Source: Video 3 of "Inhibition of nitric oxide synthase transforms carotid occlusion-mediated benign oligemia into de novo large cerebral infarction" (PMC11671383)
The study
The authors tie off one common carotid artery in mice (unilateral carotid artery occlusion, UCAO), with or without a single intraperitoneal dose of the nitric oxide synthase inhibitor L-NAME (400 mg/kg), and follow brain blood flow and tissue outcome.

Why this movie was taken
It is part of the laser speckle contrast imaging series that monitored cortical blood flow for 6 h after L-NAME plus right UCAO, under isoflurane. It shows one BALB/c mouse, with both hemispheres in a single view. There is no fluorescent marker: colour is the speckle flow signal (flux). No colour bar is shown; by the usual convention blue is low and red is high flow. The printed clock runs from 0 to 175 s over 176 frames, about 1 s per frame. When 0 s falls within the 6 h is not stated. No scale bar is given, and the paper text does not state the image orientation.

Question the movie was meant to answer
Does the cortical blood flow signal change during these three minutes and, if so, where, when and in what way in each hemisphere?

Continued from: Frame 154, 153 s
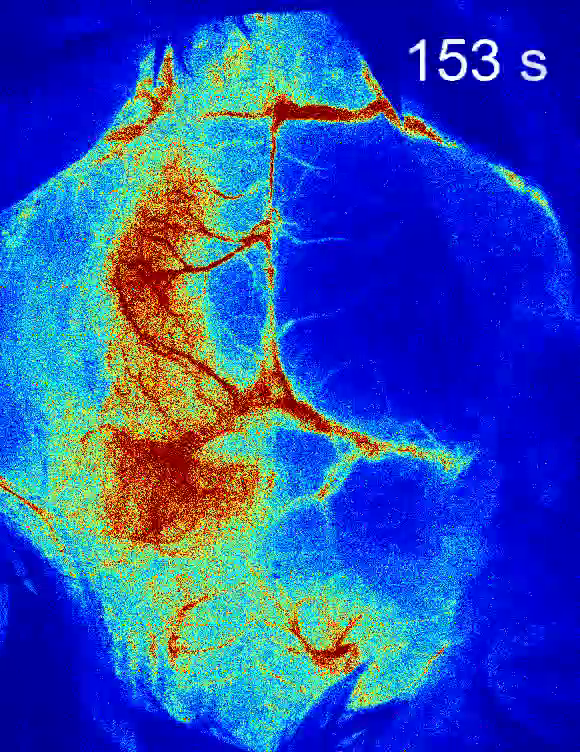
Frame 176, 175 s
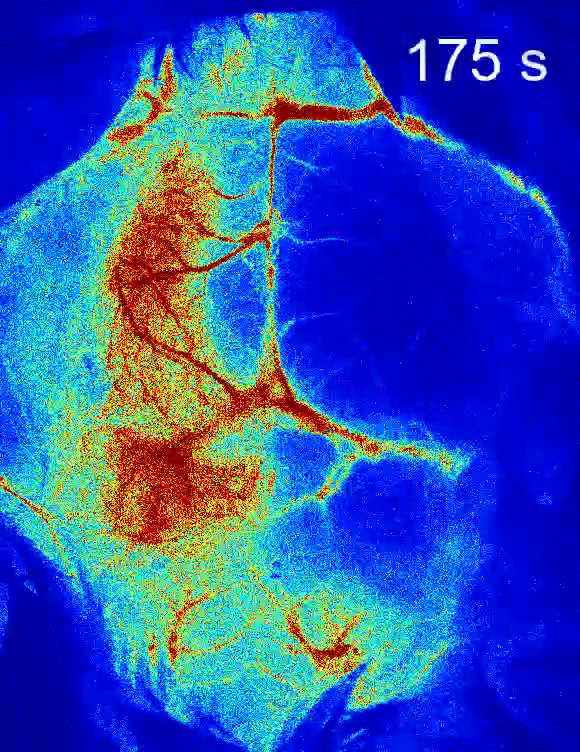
The perfused hemisphere holds its recovery, and no second wave of flow loss appears. Flux inside the curving vein has levelled off near its starting value, so arteriolar relaxation there is probably complete, and the vein and its tributaries keep strong columns to the confluence. The small gains since 153 s are at the edges of the recovered territory: the front medial margin and the low-flow band lateral to the curving vein each rise by about a tenth on the colour scale.

The midline patch remains poorly perfused and has returned to almost exactly its area at 0 s, which supports a standing supply deficit where the wave was first noticed. Such marginal tissue could plausibly trigger a depolarization, but this movie cannot show that. The far lateral cortex stays about a third below its starting signal, so recovery is incomplete there. Tissue behind the cortex only flickers, so systemic pressure still does not explain the recovery.

Within three minutes, the perfused cortex has thus undergone a spreading ischaemia that largely reversed in its medial territory. The occluded side remains almost without flow signal throughout, leaving little room to detect a further fall there. Restored flow does not prove that the tissue escaped injury.

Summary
The perfused hemisphere underwent a spreading loss of blood flow that largely reversed in its medial cortex, while the occluded-side cortex stayed almost without flow signal. At 0 s, medial cortex was strongly perfused around a low-flow patch beside the midline. Flow began to fall at the patch's lateral edge by 5-6 s, and the patch area had grown by about 60% at 11 s. The edge then moved laterally at roughly 3-4 mm/min, if the half-cortex is about 5 mm wide, and reached the front by about 20-30 s. By 63 s it had crossed the lateral strip, and veins crossing it carried thin, weak flow, as expected when upstream arterioles deliver less blood. Flow returned at the rear from about 75-95 s and further forward mostly from 110 to 140 s; by 175 s the patch was back to its starting area. The less saturated tissue behind the cortex dimmed slowly by about a third on the colour scale and did not recover. Non-brain tissue dimmed and flickered with it, so breathing motion or a slow general change may contribute, but neither explains an ordered local loss and return. Travelling arteriolar constriction, probably driven by spreading depolarization, fits best.

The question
Yes. In the perfused hemisphere, presumably left, flow falls beside the midline patch, spreads laterally and forward, and largely returns within three minutes. Frames from 6 to 12 s show onset, 34 and 63 s the broad deficit, and 94-175 s recovery; the far lateral cortex stays about a third below its starting signal, part of which may be the slow dimming. The occluded hemisphere shows no clear tissue-flow change, but its signal is too low to reveal a further fall. The movie answers where and when clearly for the perfused side, and only partly for the occluded side. It does not identify the cause: depolarization is unmeasured, and one mouse without a control cannot isolate L-NAME's contribution.

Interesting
1. The midline sinus beside the patch dimmed twice to a brief minimum, at about 24-26 s during the loss and 113-117 s during the return, with more signal in between. Its flow may have reversed while the veins feeding it failed, passing through zero each time. The minima are clear, the reversal a guess; red-cell tracking in the sinus would show direction.

2. Recovery did not retrace invasion. Along one line through the medial cortex, the rear and then the front refilled before tissue between them, just behind the forward vein and close to the patch. The patch itself preceded the wave and outlasted it, so poorly supplied tissue may have triggered the wave and delayed reopening. The order is fairly clear, the cause uncertain; image arteriole diameter with DC potential and oxygen there, and test whether restoring local flow prevents later waves.

3. A fine vessel beside the midline on the occluded side strengthened within about 25 s of the start and stayed stronger to 175 s, although the tissue around it did not change. It may carry slight collateral or redirected venous flow. The rise is small and its meaning uncertain; two-photon tracking of red cells would show direction and speed.

